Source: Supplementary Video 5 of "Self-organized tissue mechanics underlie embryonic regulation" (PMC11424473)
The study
The authors cut quail epiblasts (stage XI, memGFP membrane label), film tissue motion, and compare it with a mathematical model of forces along the embryo margin, the border between embryonic and extraembryonic territories.

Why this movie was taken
It compares posterior halves, made by UV-laser bisection, whose cut edge reattached to the vitelline membrane (left box, fixed boundary) or did not (right box, free boundary). In each box, model is left, experiment right. Top: schematic and memGFP embryo. Middle: profiles along the margin (0 mm is posterior); model contractility magenta, tension green, velocity black; measured velocities orange (fixed) or blue (free). Bottom: deformation of an initially square grid, red contraction, blue expansion. Below the boxes are stained images labelled t0+3h: GDF1 RNA (colour scale), BRA (red) and SOX3 (green) RNA; scale bars 1 mm. Imaging was every 6 min, covering about 3 h after cutting; there is no running clock.

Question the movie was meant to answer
Does the state of the cut edge affect tissue motion, tissue shape and gene expression in posterior halves, and does the model match?

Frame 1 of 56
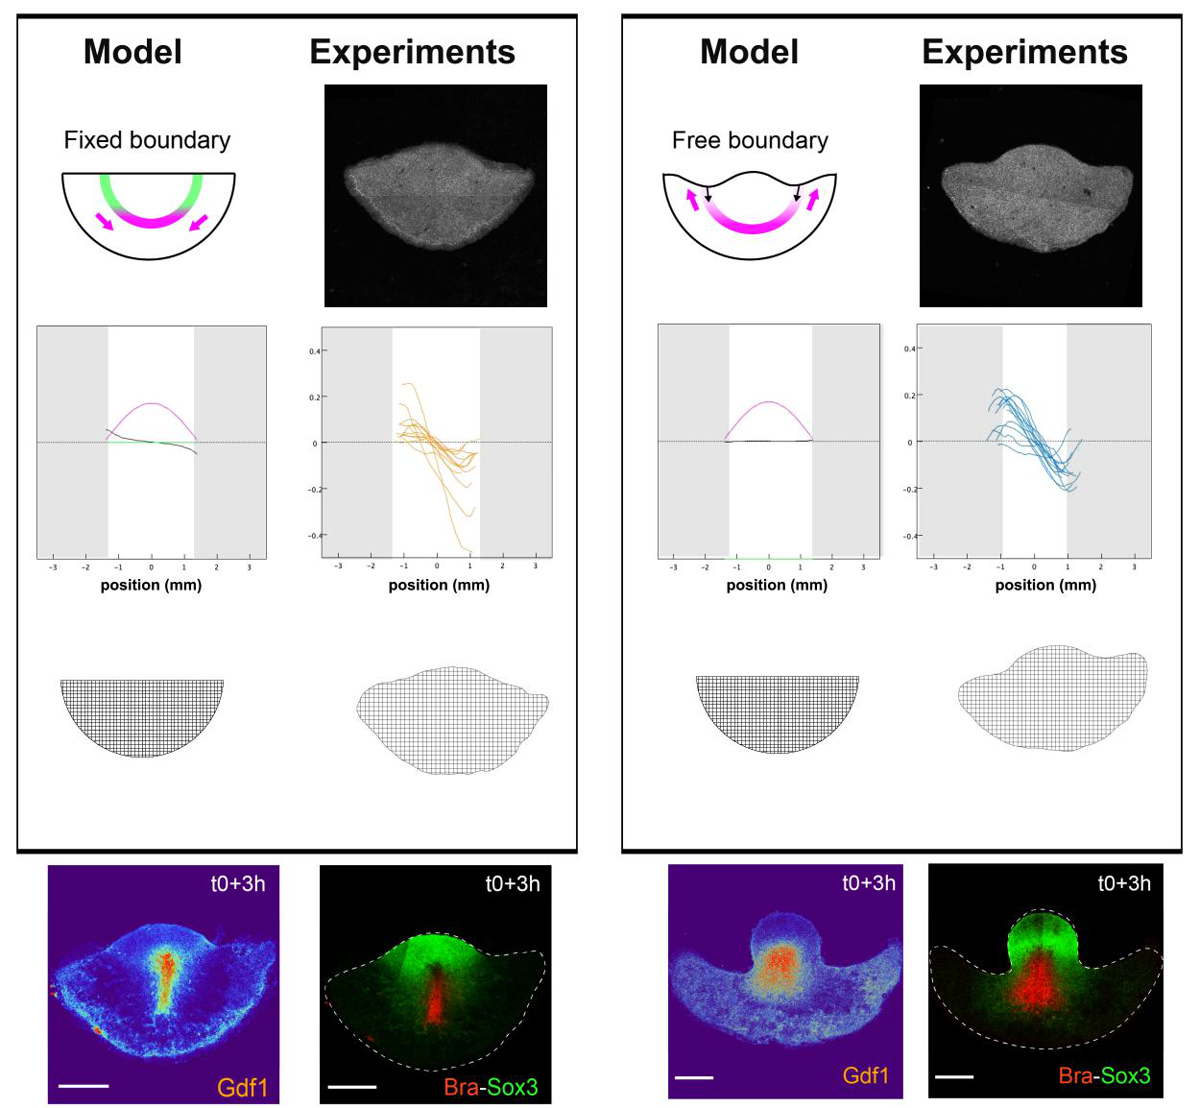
The quail epiblast is an epithelial sheet in which the embryo proper is ringed by a contractile margin bordering extraembryonic tissue. In intact embryos, other work shows that actomyosin contraction is strongest in the posterior margin, drawing lateral tissue toward the posterior midline while the less contractile anterior margin stretches. GDF1, a TGF-β family signal from the posterior margin, is necessary and sufficient for primitive streak formation in chick [PMC5694015]; BRA marks the streak and SOX3 prospective neural tissue.

Bisection opens this ring. A reattached edge can anchor the margin's ends so that it still pulls against resistance, whereas a free edge should leave the ends unloaded and able to be drawn in. The model gives both halves the same posterior contractility peak but a much lower starting tension in the free case.

The tissue grids are still undeformed, so accumulated strain starts from zero. Both cut edges already bow outward at the midline by a similar amount, so the two halves start with much the same shape. Margin tissue already converges on the posterior in most measured profiles, generally faster with free edges; the model's convergence is weak when fixed and near zero when free. The stained halves are 3 h endpoints: a narrow GDF1/BRA streak, about 0.3 mm wide, when fixed; a domain nearly 1 mm wide below a protruding SOX3 cap when free.

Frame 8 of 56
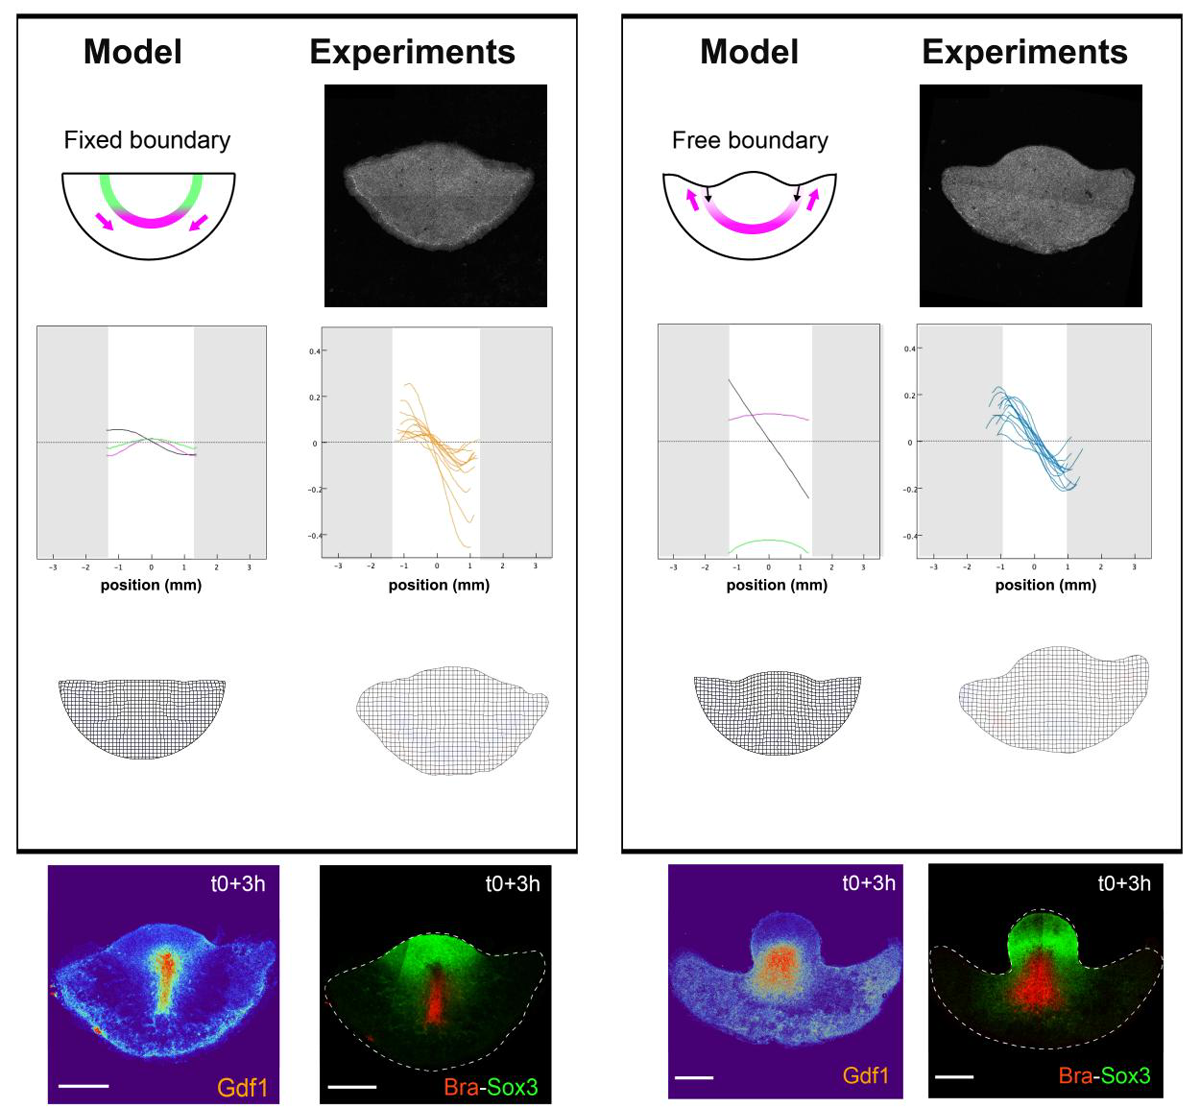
The model's unanchored margin now shortens along its whole length. Its convergence has risen from near zero to about 0.25 at each end, in an almost linear gradient, because nothing resists the pull. Its contractility has spread into the lateral ends while its posterior peak has flattened, as expected if contraction sustains contractility. In the anchored margin, convergence stays weak, and contractility has collapsed toward zero posteriorly and dipped below it laterally. Those negative values suggest that contractility is plotted relative to a baseline, and that lateral stretch lowers it.

The real tissue already moves much as predicted when free: its margins converge in increasingly similar steep profiles. Fixed-edge margins mostly remain slower, but two or three are fast, two of them reaching about 0.35 and 0.45 on one flank, above any free-edge embryo, so some anchored halves do not yet behave as held. The real free edge dips only slightly more beside its bulge, the fixed outline is almost unchanged, and both grids carry only faint strain, whereas the model's free cut edge is already bulging at the midline. Actomyosin is not imaged, so the feedback is tested here only through motion.

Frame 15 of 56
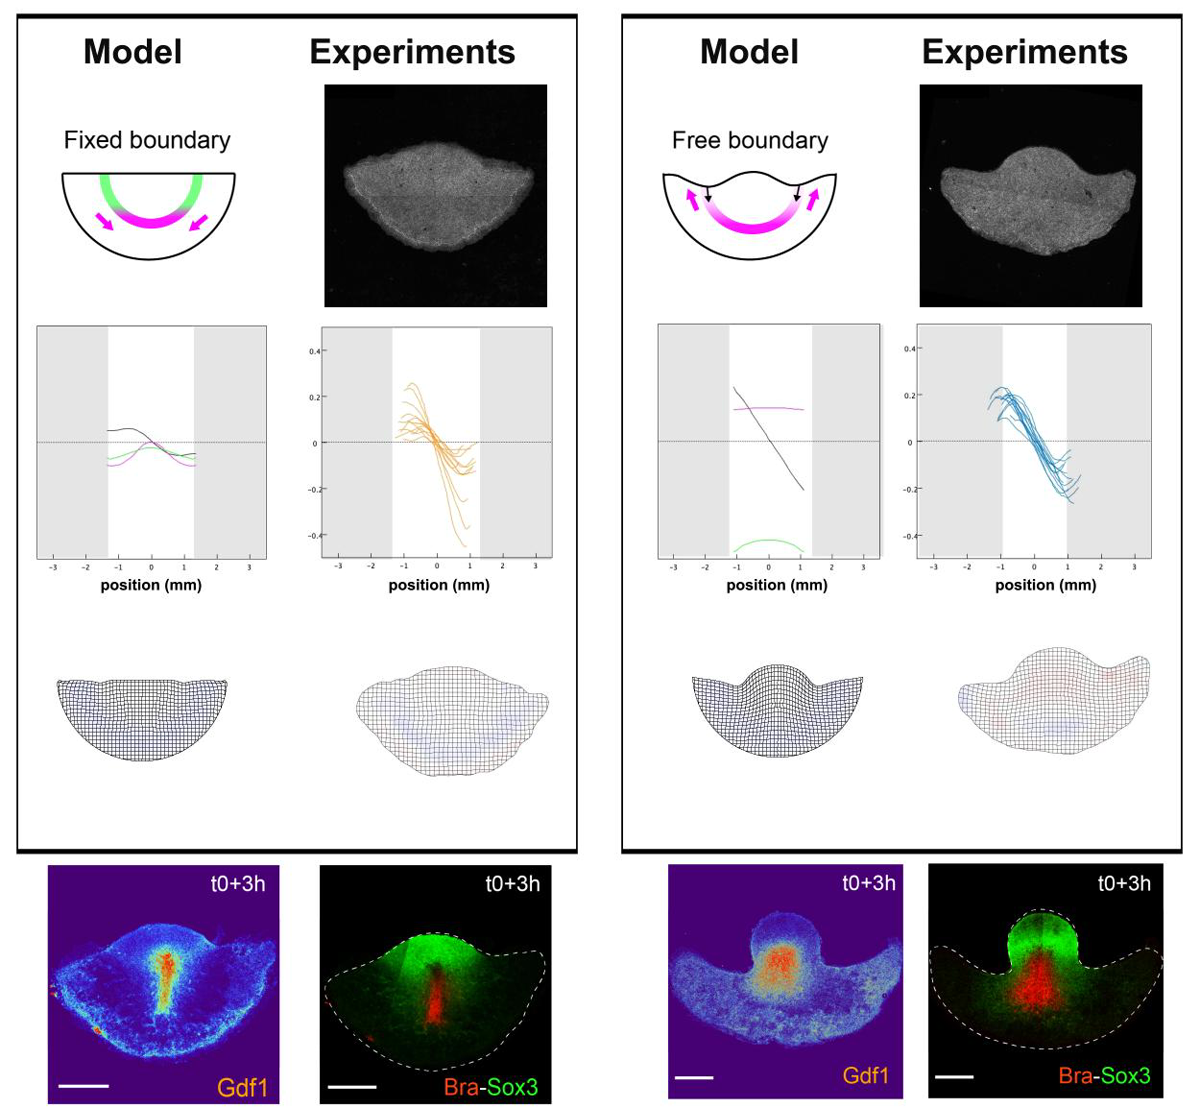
The free-edge margin is now contracting almost uniformly. In the model its contractility has levelled near 0.14 with no posterior peak, and its length has fallen from about ±1.3 to ±1.1 mm. The ends move slightly slower, but the velocity gradient is unchanged, so the shorter margin is still contracting at the same relative rate. The measured free profiles agree: the slower embryos have caught up and the curves now bundle into a steep, nearly linear slope. The real free half now responds as a whole: contraction covers about a quarter of its grid, mostly beneath the cut edge, and its notches deepen by about a fifth, probably as the margin's ends are pulled inward. Its total area slips about 2% below the start, although the model's bulge rises much further.

The anchored margin instead becomes more polarized. Model contractility holds near zero posteriorly while the flanks sink to about −0.1, and movement becomes steepest near the midline, as expected if posterior contraction stretches and weakens its neighbours. Its real half gains about 3% in area, with faint lateral and posterior expansion but little change in outline, and speeds still vary between embryos. A thin, dim fringe along its lateral cut edge is widening and has no counterpart on the free edge, probably edge cells spreading over the vitelline membrane.

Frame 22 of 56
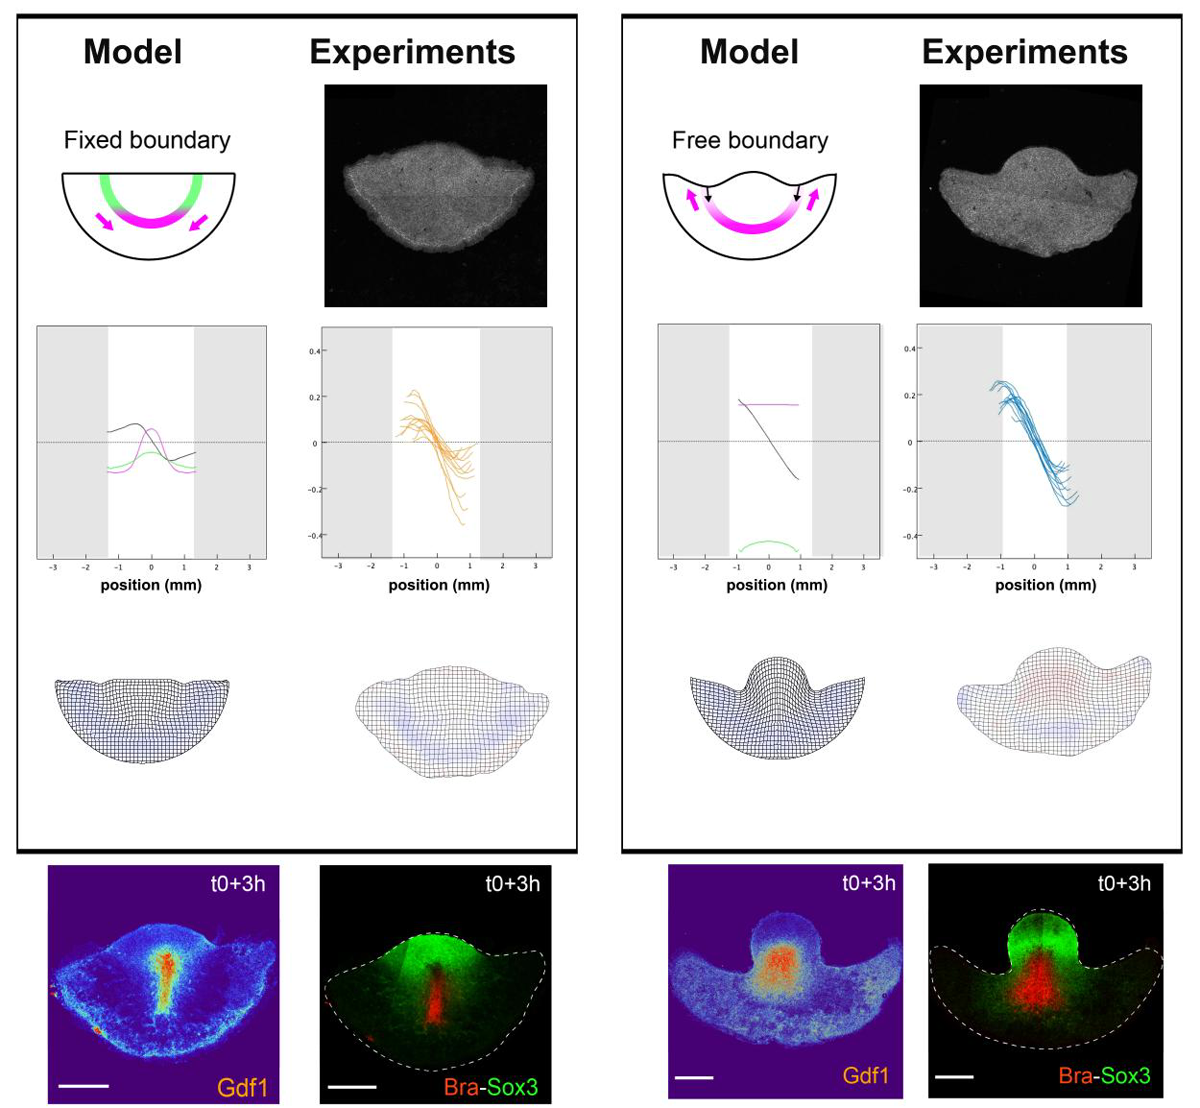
The anchored margin is rebuilding a posterior contractile domain. In the model, posterior contractility climbs from zero to about 0.06 while the flanks sink to about −0.13. Convergence now peaks about 0.5 mm from the midline and falls off toward the ends, so the posterior margin shortens while its flanks lengthen. This is what tension feedback predicts: held ends force neighbouring tissue to stretch and weaken, confining contraction to the midline. The measured profiles remain variable, but the fastest embryo has slowed, and some curves also fall off laterally. Expansion strengthens in a U-shaped band, probably extraembryonic tissue spreading outside the margin.

The free margin has no such competition. Model contractility is flat near 0.15, and its ends slow as the margin shortens to about ±0.95 mm. Measured convergence instead rises slightly, to about 0.25, and the embryos bundle more tightly. Contraction now concentrates beneath the bulge, with expansion posterior to it, although the real bulge still grows far less than the model's.

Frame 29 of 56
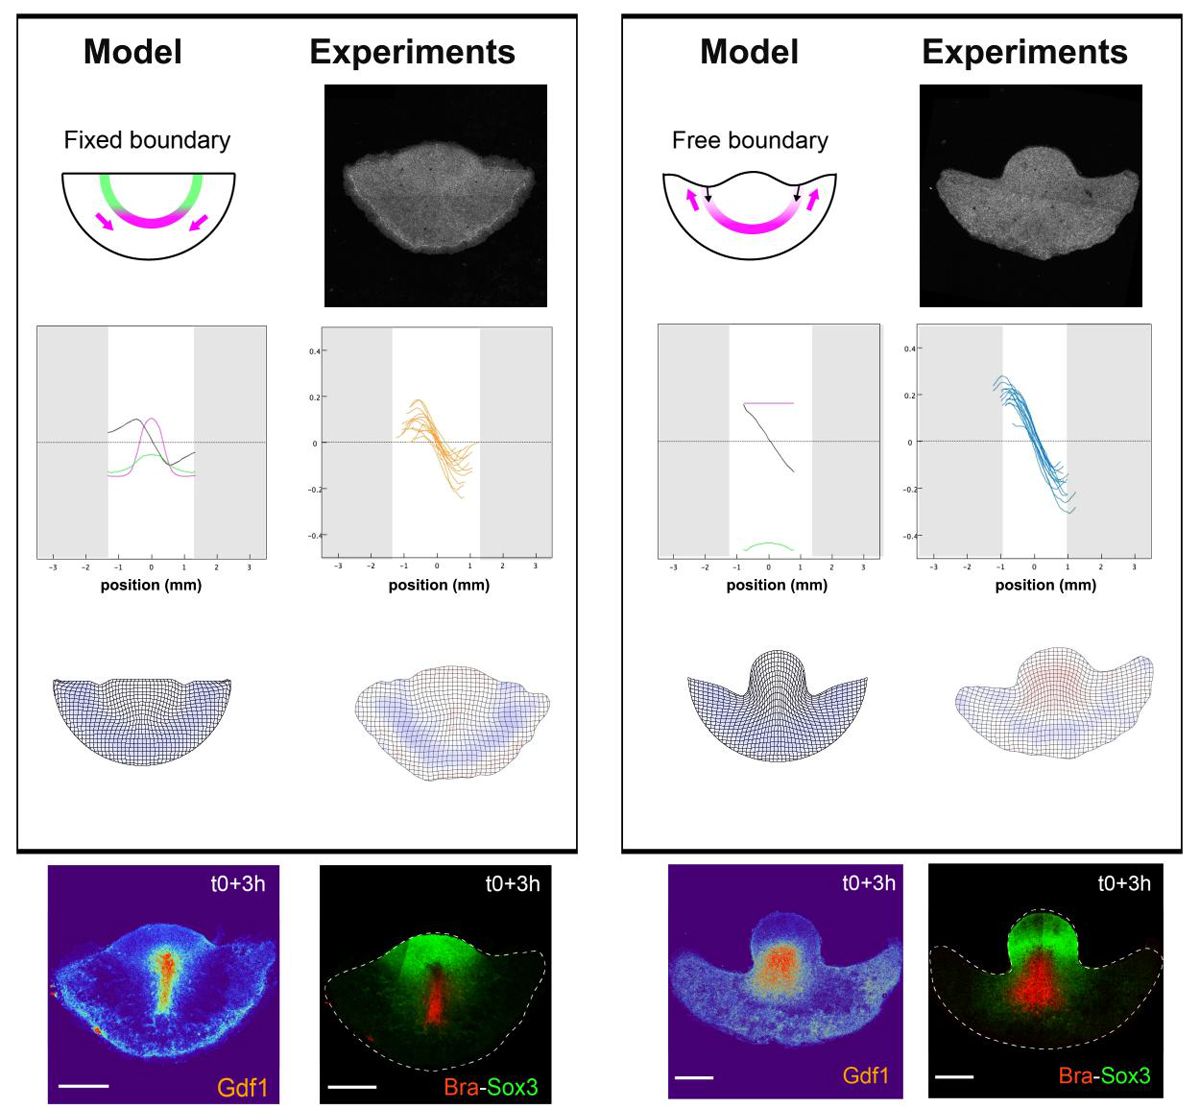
The anchored margin is sharpening its posterior contractile domain. In the model, posterior contractility rises to about 0.10 while the flanks fall to about −0.15, so the midline gains as its stretched neighbours weaken. The real margins now resemble this more closely: the fastest embryo has slowed further, and more profiles peak about 0.5 mm from the midline and drop laterally, suggesting that the flanks are being stretched. Expansion deepens in the U-shaped band, and faint contraction appears along the midline, perhaps from tissue converging where the streak forms.

The free margin still contracts as one unit. Model contractility stays flat, near 0.16, as the margin shortens to about ±0.8 mm and narrows the bulge's base. The real free half is reshaping too: its notches deepen by a further 10–15% and the bulge's sides steepen into a rounded knob. Its cap stays at the same level, so the knob forms mainly because the flanking cut edge draws back. Contraction beneath the bulge intensifies, while expansion posterior to it spreads into the lateral arms. The fastest measured convergence approaches 0.3 while the model slows, and several profiles level off or turn back near their ends. Real lateral margins therefore probably contract less uniformly than the model predicts.

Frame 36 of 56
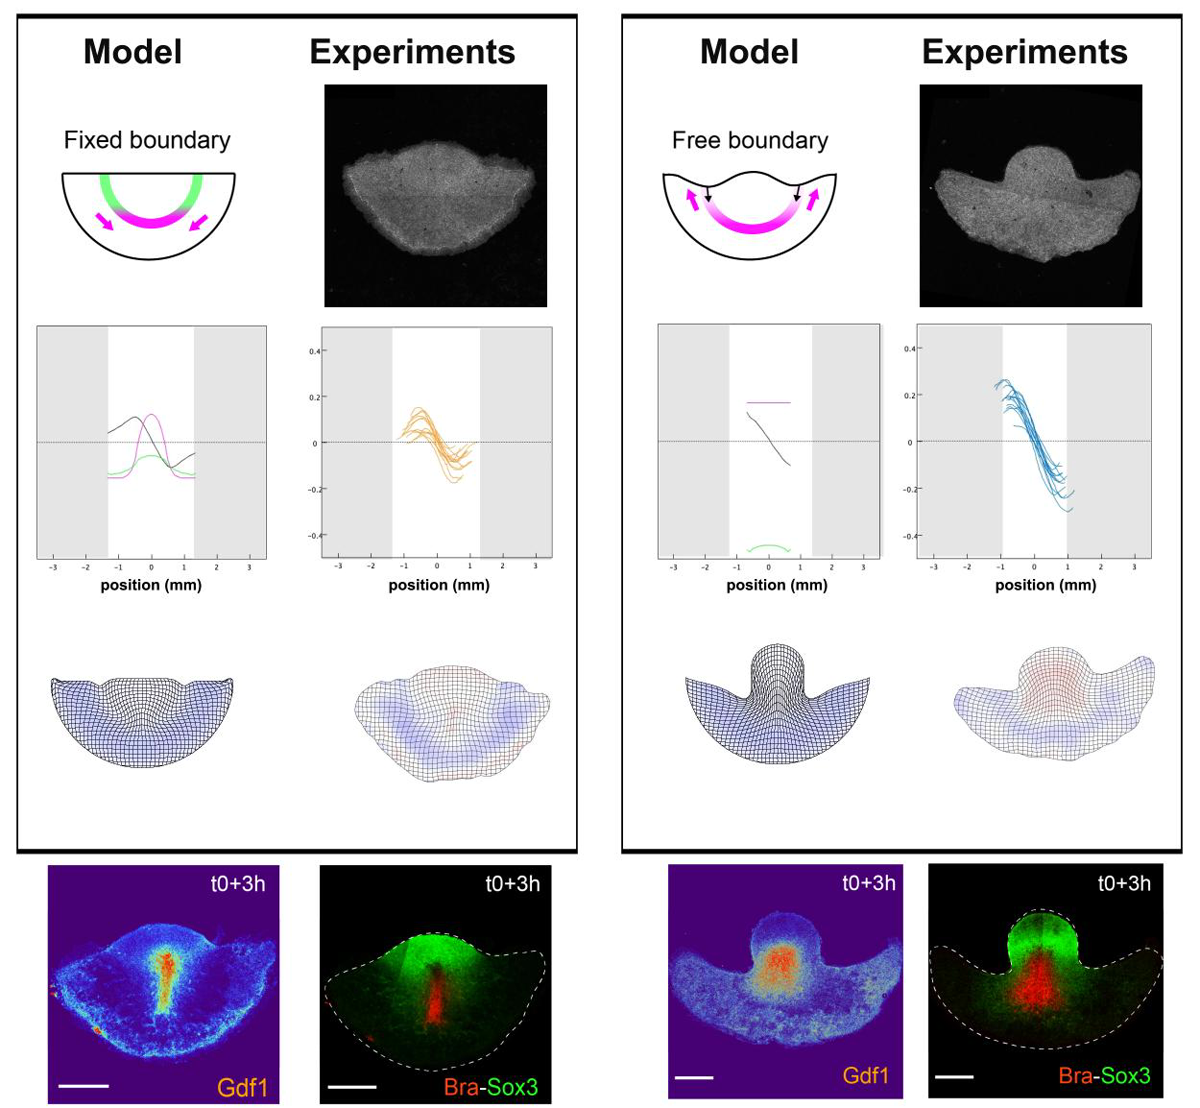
The anchored margin is settling into a stable pattern, with a contracting posterior core between stretching flanks. Model contractility rises only slightly, to about 0.12 posteriorly, with the flanks near −0.15, so the feedback appears to be saturating. The real margins move closer to this: their fastest convergence drops to about 0.15 to 0.18, and several profiles fall toward zero laterally. Held ends that barely move while tissue nearer the midline is drawn in imply flank stretching.

The free margin keeps contracting throughout in the model. Its ends slow because the margin is shorter, about ±0.68 mm, while contraction per unit length falls only slightly. Its plotted tension stays far below the anchored case, consistent with unloaded ends. Real free margins remain steep and bundled, at about 0.26 to 0.3 in the fastest embryos, but turn back laterally and shorten less than predicted, perhaps because attached extraembryonic tissue resists them. The real bulge has almost stopped narrowing, yet the notches beside it still deepen by about a tenth as the lateral cut edge is drawn back. Contraction persists beneath the bulge while expansion spreads further through the arms on either side.

